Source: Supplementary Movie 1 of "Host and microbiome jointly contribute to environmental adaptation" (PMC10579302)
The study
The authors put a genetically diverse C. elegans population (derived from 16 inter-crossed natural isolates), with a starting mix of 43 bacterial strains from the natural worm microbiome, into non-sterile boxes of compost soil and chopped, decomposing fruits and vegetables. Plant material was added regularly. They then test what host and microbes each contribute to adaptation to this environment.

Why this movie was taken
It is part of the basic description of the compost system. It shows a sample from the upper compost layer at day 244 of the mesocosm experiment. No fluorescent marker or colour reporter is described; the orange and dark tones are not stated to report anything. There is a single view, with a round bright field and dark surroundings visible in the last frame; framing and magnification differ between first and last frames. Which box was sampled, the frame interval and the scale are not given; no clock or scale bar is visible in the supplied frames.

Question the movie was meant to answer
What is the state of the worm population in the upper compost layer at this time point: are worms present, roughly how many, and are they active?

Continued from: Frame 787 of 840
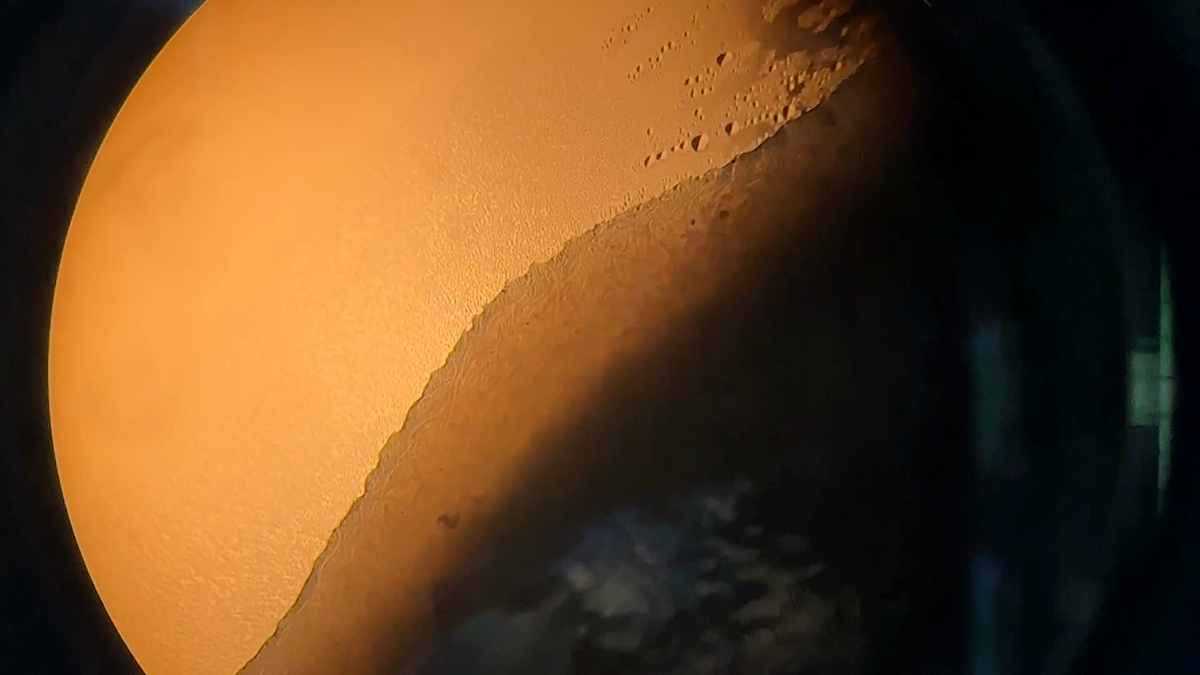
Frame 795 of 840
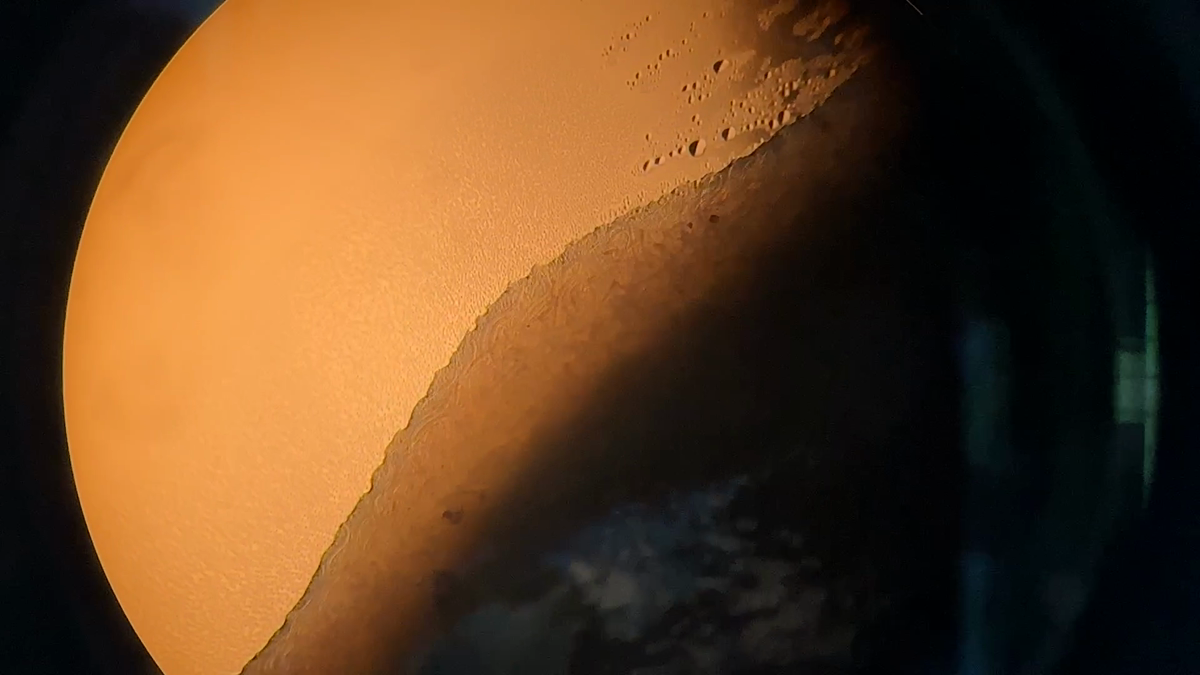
The worms rearrange through most of the film's edge over these eight frames. One wavy body running beside the lower margin can be recognised throughout, while curved outlines just above it become more distinct and spread at different angles by about the middle of the interval, then persist. Elsewhere little of the earlier pattern survives, most plainly beneath the upper notches, whereas the droplets outside keep theirs. Sharper detail and slight dimming of the background help some bodies show, but they would not replace the pattern inside the edge alone. This is the same turnover within about a dozen frames seen in the closer views.

Nested bodies stand out better beneath the upper notches, supporting continued crowding there. Once a zoom-out of about two percent is allowed for, the larger of the paired upper particles drifts along the mat toward the lower end by most of its own width, while its smaller companion and the lower particle stay nearly fixed, so the worms probably push or stir it locally. The film's edge and outside beads do not move, and there is no sign of dispersal. The shaded interior still hides the rest of the population.

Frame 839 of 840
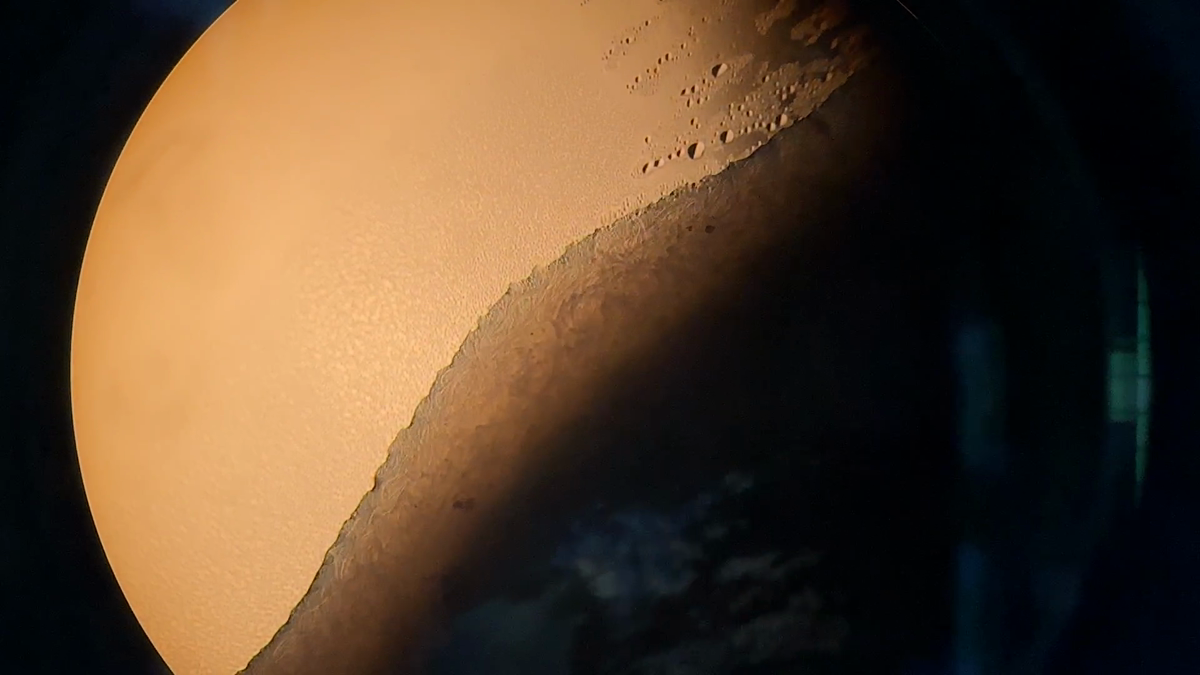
The worms are still rearranging to the end of the movie, so their activity persists into this wide view. Along the lower margin, the long wavy strands break up, tilted and splayed bodies replace them, and by the end tight curves lie against the edge. Over these 44 frames almost none of the earlier arrangement survives, while the margin notches and the droplets outside stay in place. Nested curls beneath the upper notches also stand out more, though the lighting change could account for part of that.

Allowing for a slight shift and zoom-out, the lower dark particle creeps along the film toward its upper end, while the larger of the upper pair moves slightly away from the margin. Such slow, differing drifts fit local pushing and stirring better than one uniform current.

The film's edge and outside beads keep their arrangement, so the worms churn without visible dispersal. The sample thus holds a dense, active population at day 244, but overlap and shadow prevent a count, and species, stage and feeding remain unresolved.

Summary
Nematodes in compost graze on the bacteria that decompose plant matter, and they move by alternately contracting dorsal and ventral body-wall muscles against a pressurised body. At frame 1, slender worm-like bodies were already packed along the edge of what is probably a wet film. From then on, bundles, arcs and tangles kept forming and dissolving. Away from the very edge, about half of the local arrangement was replaced every three to four frames and almost none was left after about twelve, while the droplets outside stayed fixed. Neighbouring groups changed in different directions, no wave travelled steadily along the edge, and dark particles drifted separately, so the animals were probably driving their own bends and sliding past one another, with some local stirring of fluid. The view enlarged from about 417 to 450 and zoomed out from about 755 to 800; with that allowed for, the worms kept turning over at a similar pace through the zoom-out and on to frame 839. They churned throughout without visibly spreading. Real elapsed time is unknown because the frame interval is not given.

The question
The movie answers partly. Worms are clearly present and active: frames 1 and 427 show the packed bodies, and comparisons across 1–109, 427–439, 783–795 and 795–839 show repeated rearrangement beside a fixed edge and fixed droplets. Number is answered only roughly. About fifty to sixty outlines cross a line drawn along much of the edge in the early view, and the band is several bodies deep, so hundreds are likely, but overlap, shadow and the missing scale prevent a count. Frames 761–839 suggest that crowding follows most of the visible edge. One sample cannot give density across the compost layer, particularly as handling may have concentrated the animals. The authors describe the worms as proliferating, but no eggs, hatching or growth can be seen here. In wild rotting fruit, very large *Caenorhabditis* populations proliferate yet always include some pre-dauer or dauer larvae (PMC3414772), so a mixture is plausible. Identifying these worms as *C. elegans* rests on the experiment's description.

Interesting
1. The worms crowd inside the film's edge without visibly crossing it. Surface tension may confine them, or they may aggregate actively, a behaviour that varies among natural isolates (PMC3527333). I am confident of the crowding but unsure of its cause. Adding water to extend the film, or comparing solitary and aggregating strains in identical films, would help separate these.

2. Neighbours align briefly, then lose that order, and no lasting direction or travelling wave emerges along the edge. Collisions between bending bodies could produce this without signalling. I am fairly confident of the brief alignment, but not of its mechanism. Timed, higher-magnification tracking at different densities, with paralysed worms as a control for flow, could test it.

3. A few long strands (frames 545–757) outlast many bundles; one remains recognisable from about 695 to 721 while shorter neighbours cross it. They may be adults among larvae, implying recent reproduction, or several worms end to end. The paper's companion movies, of worms released from compost of the same experiment, show large and small worms together, which makes adults more plausible. Confidence is moderate to low. Washing out and staging worms, looking for eggs, testing detergent resistance for dauers and sequencing individuals for species would resolve this.

